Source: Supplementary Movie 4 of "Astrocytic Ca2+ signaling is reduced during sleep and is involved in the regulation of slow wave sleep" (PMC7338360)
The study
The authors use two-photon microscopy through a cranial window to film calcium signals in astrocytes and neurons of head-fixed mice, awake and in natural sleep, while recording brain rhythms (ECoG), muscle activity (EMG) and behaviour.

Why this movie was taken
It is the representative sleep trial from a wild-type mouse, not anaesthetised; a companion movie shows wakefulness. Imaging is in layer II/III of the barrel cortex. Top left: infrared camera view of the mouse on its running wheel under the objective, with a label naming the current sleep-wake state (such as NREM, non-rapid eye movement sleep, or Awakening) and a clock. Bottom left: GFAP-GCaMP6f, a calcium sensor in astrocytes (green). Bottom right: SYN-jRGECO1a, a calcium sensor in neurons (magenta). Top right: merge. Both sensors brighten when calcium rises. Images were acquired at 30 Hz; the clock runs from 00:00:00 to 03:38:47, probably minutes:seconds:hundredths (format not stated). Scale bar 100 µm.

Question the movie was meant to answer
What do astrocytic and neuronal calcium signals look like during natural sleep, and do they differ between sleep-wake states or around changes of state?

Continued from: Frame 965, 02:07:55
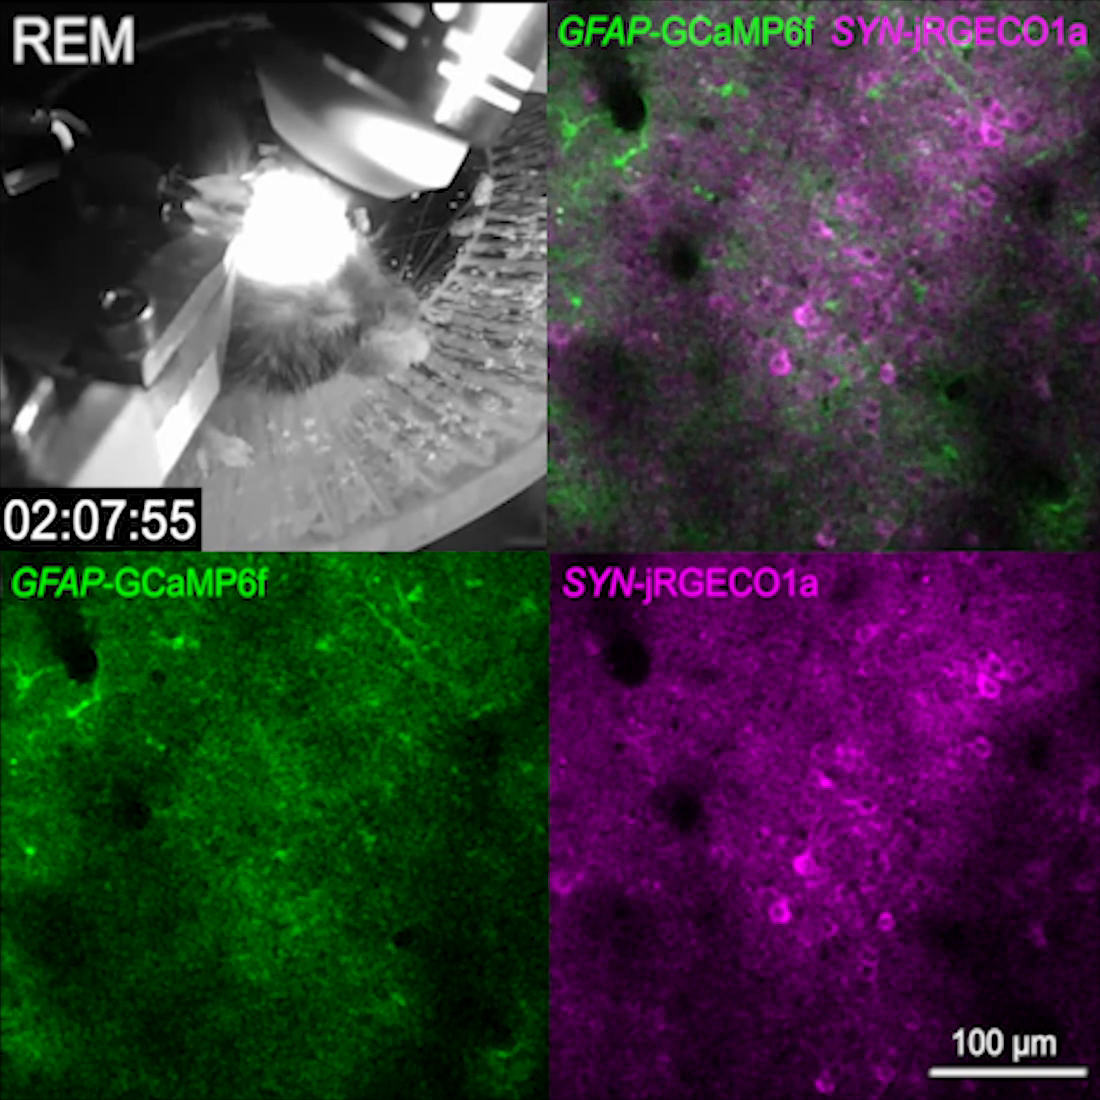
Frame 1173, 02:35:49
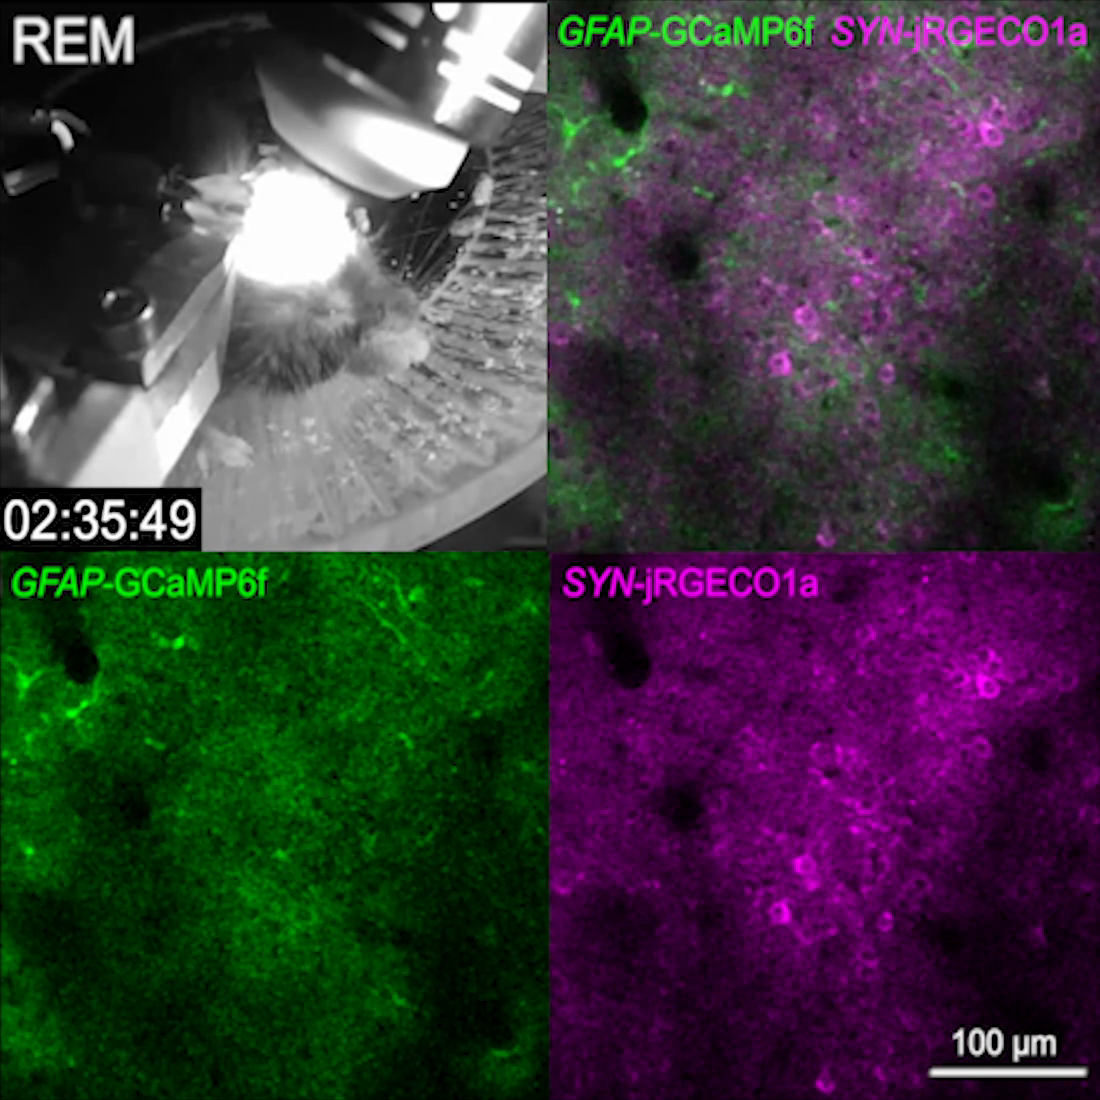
The astrocytes stay in their REM pattern for another 28 seconds, with calcium signals confined to small parts of processes. The clearest is a segment 10 to 15 µm long deep in the mesh, which signals twice: from about 02:19:20 to 02:22, and again from about 02:23:40 to 02:27, reaching about twice its resting level each time. Two pulses about four seconds apart from one site, neither spreading to a soma or arbor, suggest that a local store or channel cluster recharges and fires again. A second compact spot, nearer the first vessel, lasts about two seconds around 02:26, so the two need not be linked. The endfoot-like patch shows no lasting rise.

The whiskers and face twitch between about 02:13 and 02:19, again without any field-wide astrocytic response. Individual neurons continue to brighten and dim for a few seconds at a time, and the slight jRGECO1a haze increase does not persist.

The lumens of the two vessels keep the size they had in NREM and IS, to within a few per cent. In other work, mouse pial arteries dilate in REM and cortical arterioles also change diameter (PMC9941497). No such dilation is evident here, perhaps because these vessels are not arterioles.

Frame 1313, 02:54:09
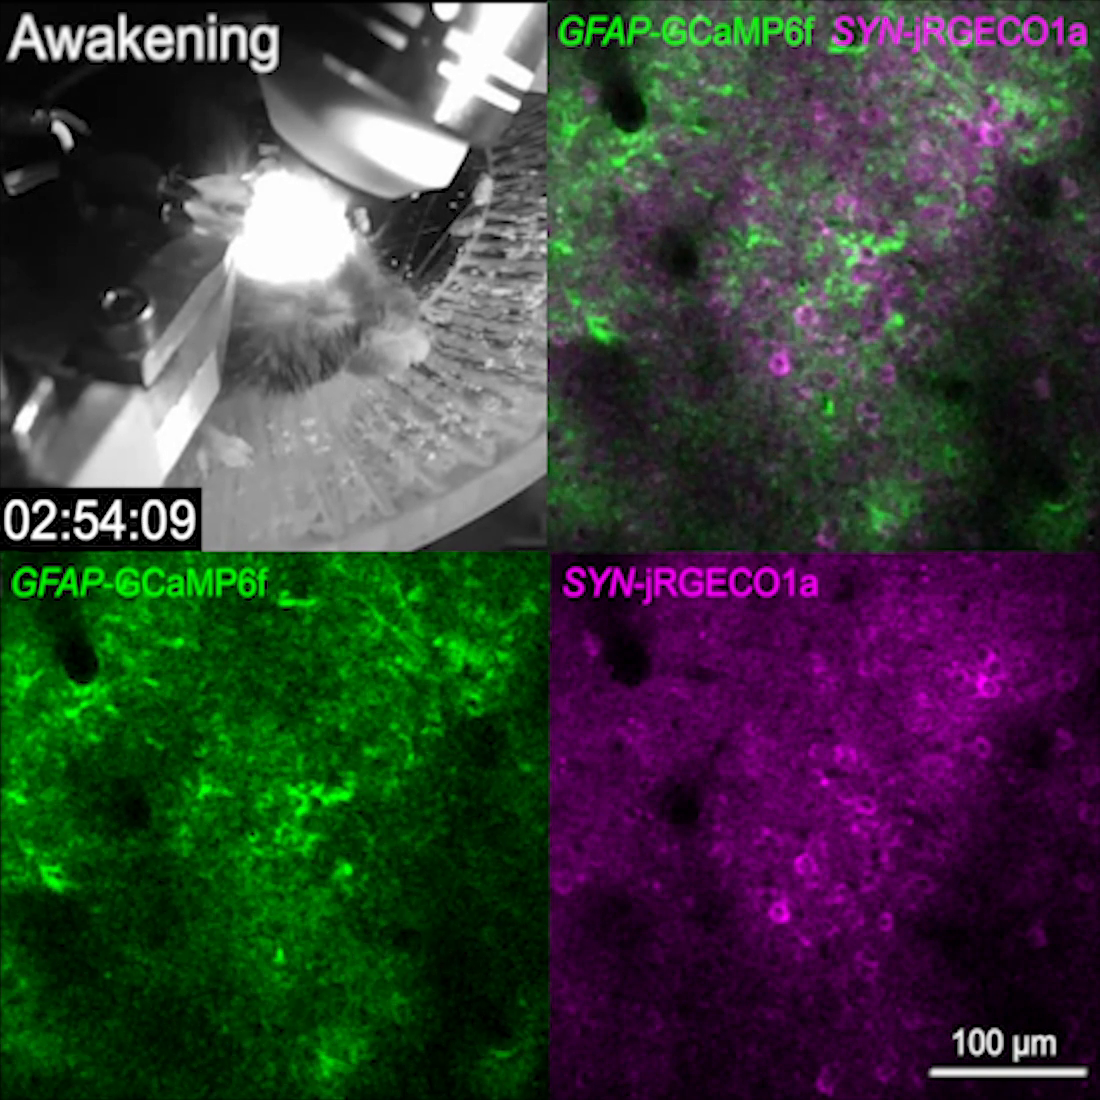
As the mouse wakes from REM, its astrocytes switch from scattered microdomain signals to a rise in calcium across much of the field. The start is staggered. A few separate process segments light up while the label still reads REM, one deep in the mesh at about 02:52:10, another between the vessels and the long processes by 02:52:33, and a third below the first vessel at 02:53:21, and all three then stay bright. The label changes to Awakening by 02:53:45, when clusters near the first vessel, through the central mesh and around the long processes join in. By 02:54:09 the mean signal is up by nearly a fifth, spanning several astrocyte territories. The earliest sites may be chance microdomains, but they raise the possibility that astrocytes begin up to 1.6 seconds before the scored waking; in other work astrocytes change activity just before sleep–wake transitions (PMC7968927).

Separate clusters rising together suggest a shared trigger. Noradrenaline, acting through Gq-coupled receptors and IP3-driven release, is the leading candidate, though unmeasured. The whiskers shift slightly at 02:54:09, but limbs and body stay still. A larger twitch near 02:39 in REM brought no such rise, so movement is an unlikely trigger.

Neurons show no surge. Their somata dim together from about 02:53, by some 12% on average at 02:54:09; lower firing or an optical change could explain this.

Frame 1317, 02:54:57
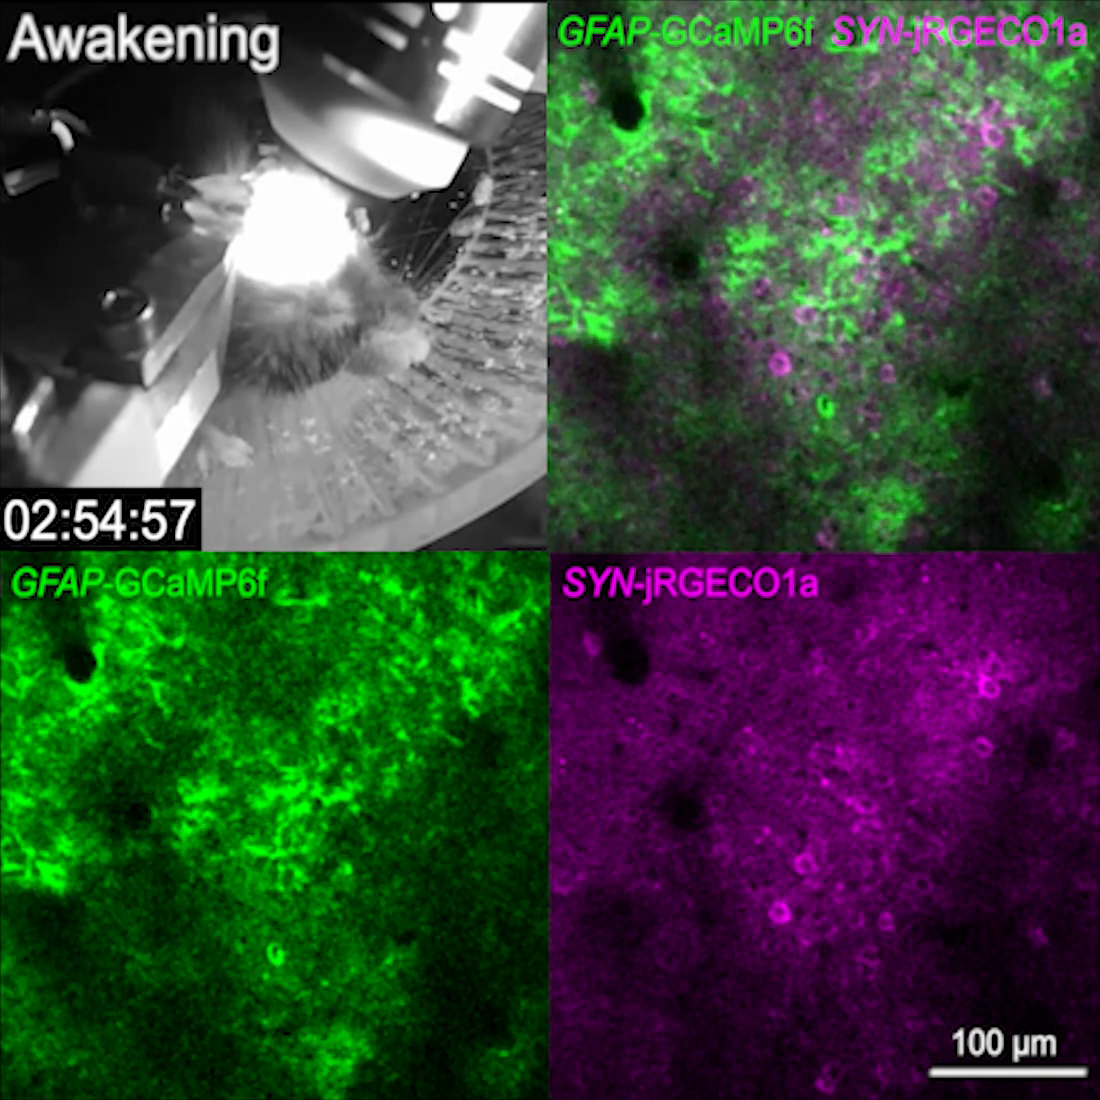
Astrocytes keep recruiting processes as the mouse wakes, and the mean calcium signal climbs from nearly a fifth to about half above its REM level within about 0.8 seconds. The processes that flared first act like starting points: by 02:54:33 their neighbours in the central mesh and around the first vessel have joined, and by 02:54:57 separate clusters merge into near-continuous bright arbors. Growth at several sites at once, without a single travelling front, supports a shared trigger such as noradrenaline. Within each astrocyte, IP3 receptors sensitised by calcium could then amplify release from branch to branch.

Processes still lead, with no somata clearly filled. A ring roughly 10–15 µm across brightens below the central cluster; it has no obvious neuronal counterpart and could be an endfoot around a capillary or cytoplasm around an astrocyte nucleus.

Neurons again show no surge. Their shared dimming reaches its lowest point of the movie at 02:54:33, with about one soma in six clearly below its usual range, and starts to recover by 02:54:57. Reduced firing at the change of state or an optical change could explain this; the rings keep their outlines, so a large focal shift is unlikely. The mouse's limbs and body remain still, so the spread does not need locomotion.

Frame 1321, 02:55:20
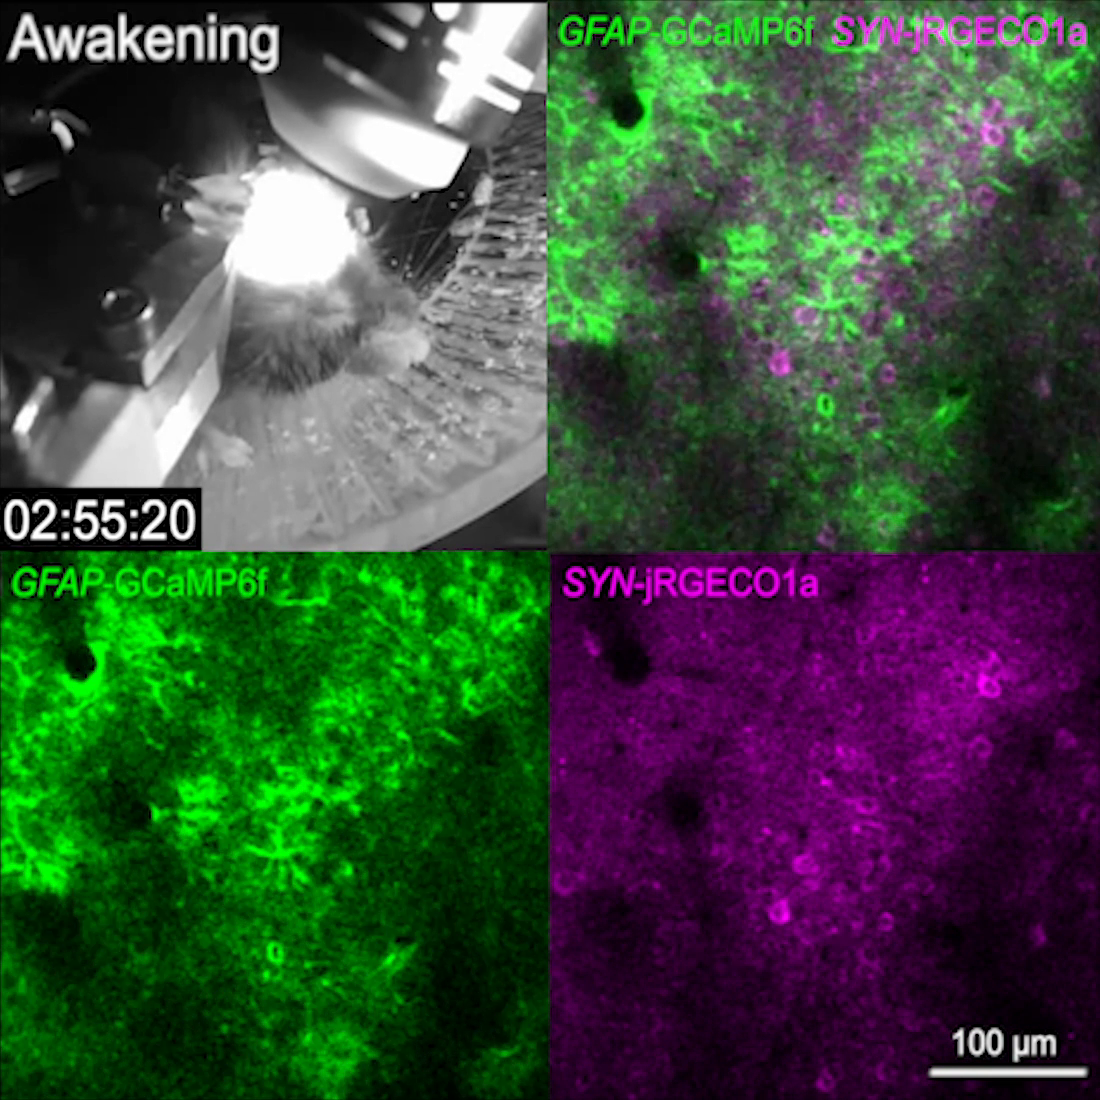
As arousal continues over another 0.4 seconds or so, astrocyte calcium reaches organised branches and vessel contacts as well as the fine mesh, and the mean signal arrives at its plateau, about 60% above the REM level. In the central cluster, radiating branches light up around a common hub, revealing part of one astrocyte's arbor and perhaps the edge of its soma. Calcium signal also strengthens in the endfoot crescent around the first vessel, in a process ending on the second, and, most steeply, in a bundle beside a deeper vessel-like area, which is now nearly three times its resting level. These thicker structures start later than the first mesh clusters, so IP3-driven release spreading from fine processes into branches and endfeet would fit. Endfoot calcium can influence vessel tone in other work, but the lumens change here by no more than a few per cent.

Neurons still show no surge: their shared dimming is recovering, and their rings hold the same outlines, so a focal change does not explain the new astrocytic structures. The mouse shows no obvious movement.

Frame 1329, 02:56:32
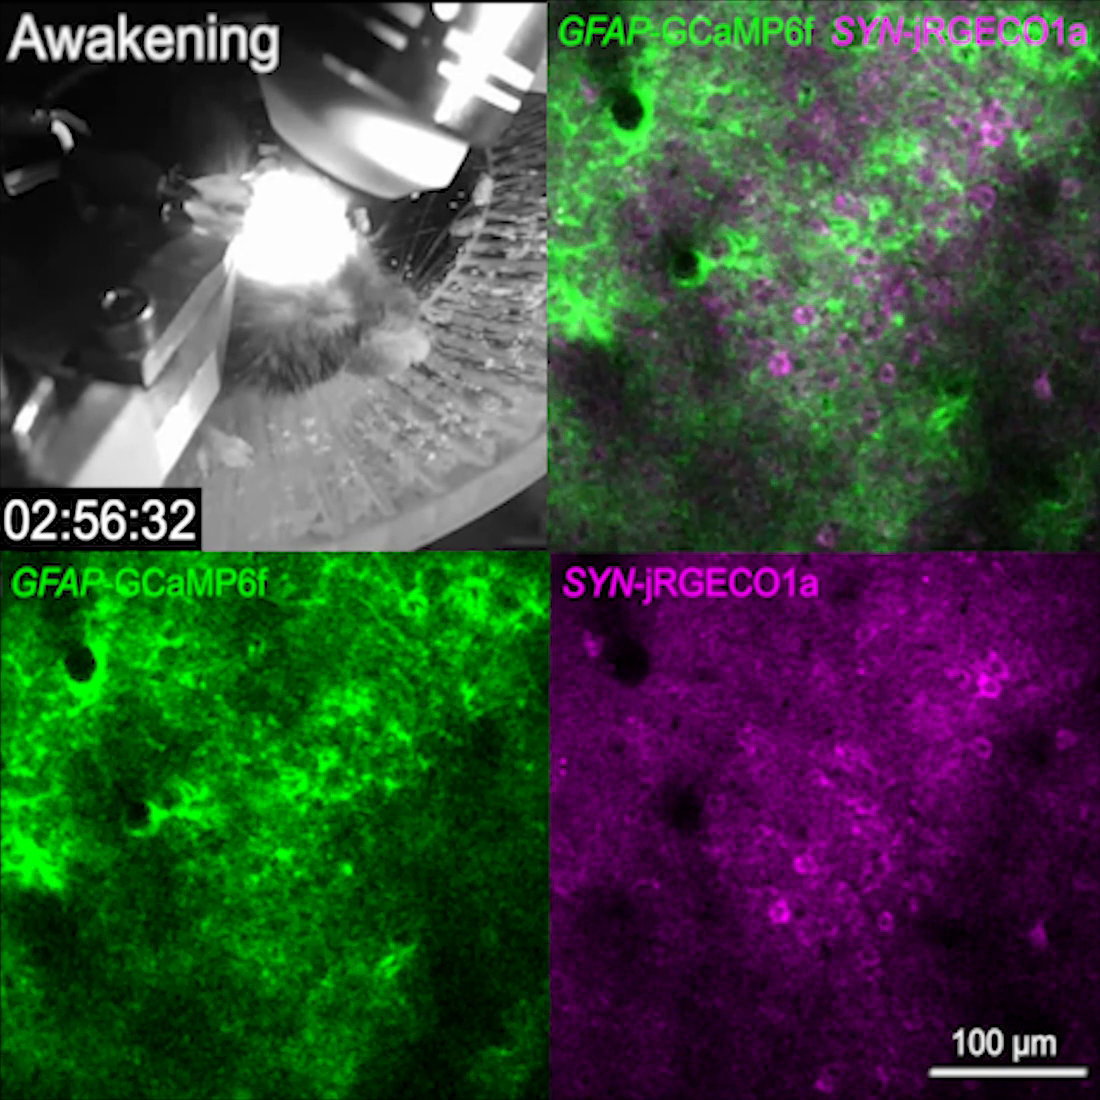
Astrocytes hold their arousal calcium rise across most of the field for another 1.2 seconds or so, with the mean signal flat at about 60% above REM, but its pattern shifts from fine branches toward thicker structures and vessel contacts. The cluster at the field edge below the first vessel fills into a solid patch. The process reaching the second vessel climbs from about 1.6 to 2.3 times its resting level, and by 02:56:32 its signal curves along part of the vessel wall, as an endfoot would. Calcium continuing to spread through connected processes could explain this.

The radiating arbor and the small ring below it lose their outlines by 02:56:08. Around the arbor calcium has not cleared: mean signal there stays nearly twice its resting level, so the branches are being lost against a brighter, more even mesh. Neuronal rings keep their shape and position, although a shift in depth of a micrometre or two, enough to lose fine branches, cannot be excluded.

The first vessel's lumen is about 4% smaller in area than in REM. In other work, pial arteries constrict on awakening after REM (PMC9941497), but so small a change could also come from slight tissue movement. Neurons show no population-wide surge, and the mouse shows no obvious movement.

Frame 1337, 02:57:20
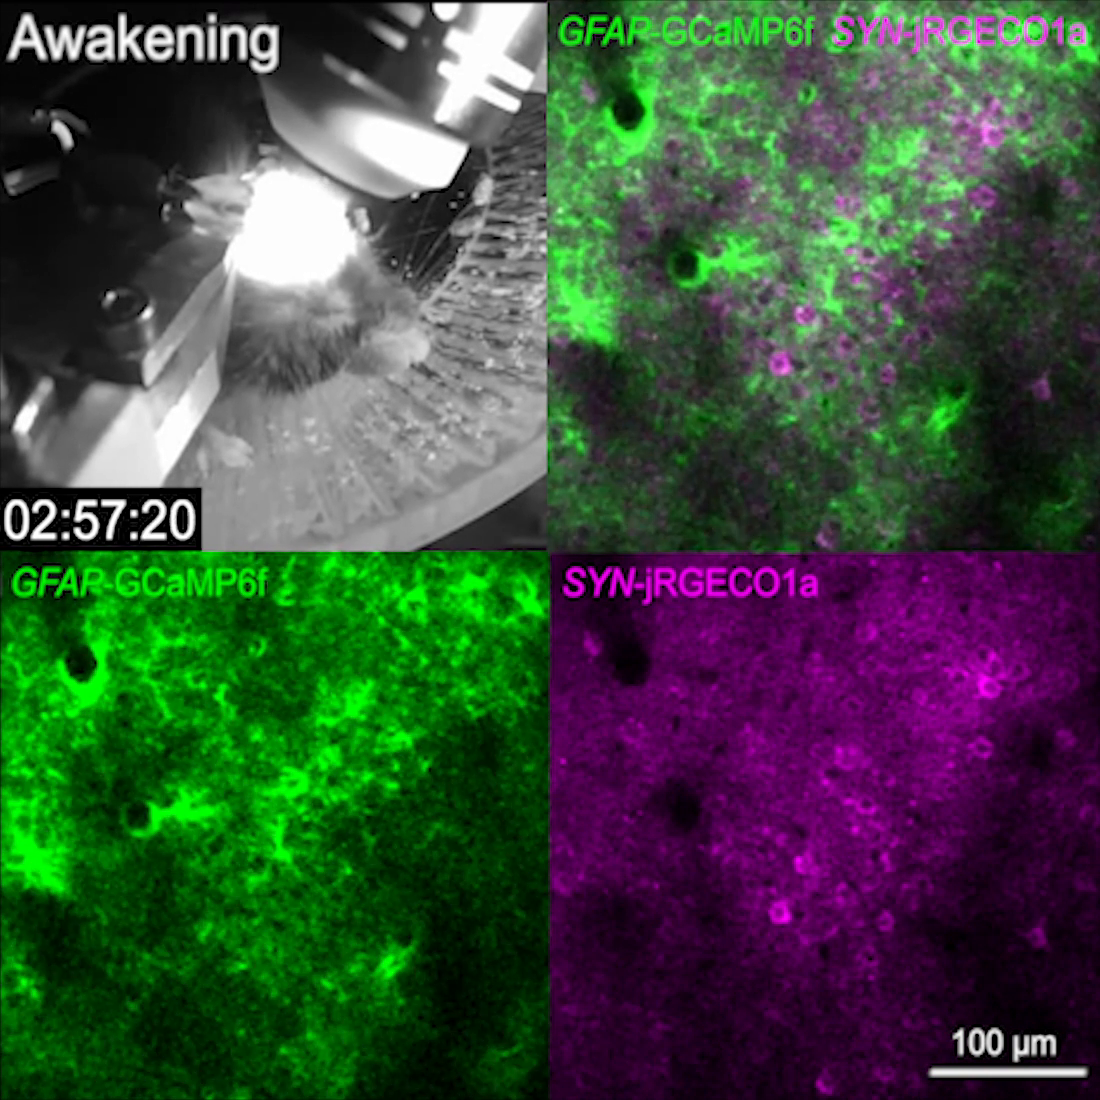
Astrocytes sustain their arousal calcium rise for another 0.8 seconds, and it keeps consolidating in thicker branches and vessel contacts while the first mesh clusters begin to slip back. The process reaching the second vessel fills into a solid, forked trunk by 02:56:56, now nearly three times its resting level. By 02:57:20 its signal wraps most of the vessel wall, where before it followed only part, suggesting that the endfoot and its parent branch now share high calcium. The bundle beside the deeper vessel-like area also strengthens. Continued IP3-driven release through connected compartments would fit.

Below the central cluster, a hub with short radiating branches emerges, in the same place as the arbor seen two seconds earlier, so it is probably the same astrocyte. Signal at this site never fell in between; the hub now stands out because the fine mesh around it becomes less even. It may be a soma edge with its main branches, but no clearly filled soma is visible.

Neuronal rings hold their outlines and show no surge, and the mouse stays visibly still. The second vessel's lumen does not enlarge in the neuronal channel, so its rounder look comes from the bright endfoot around it, not from dilation.

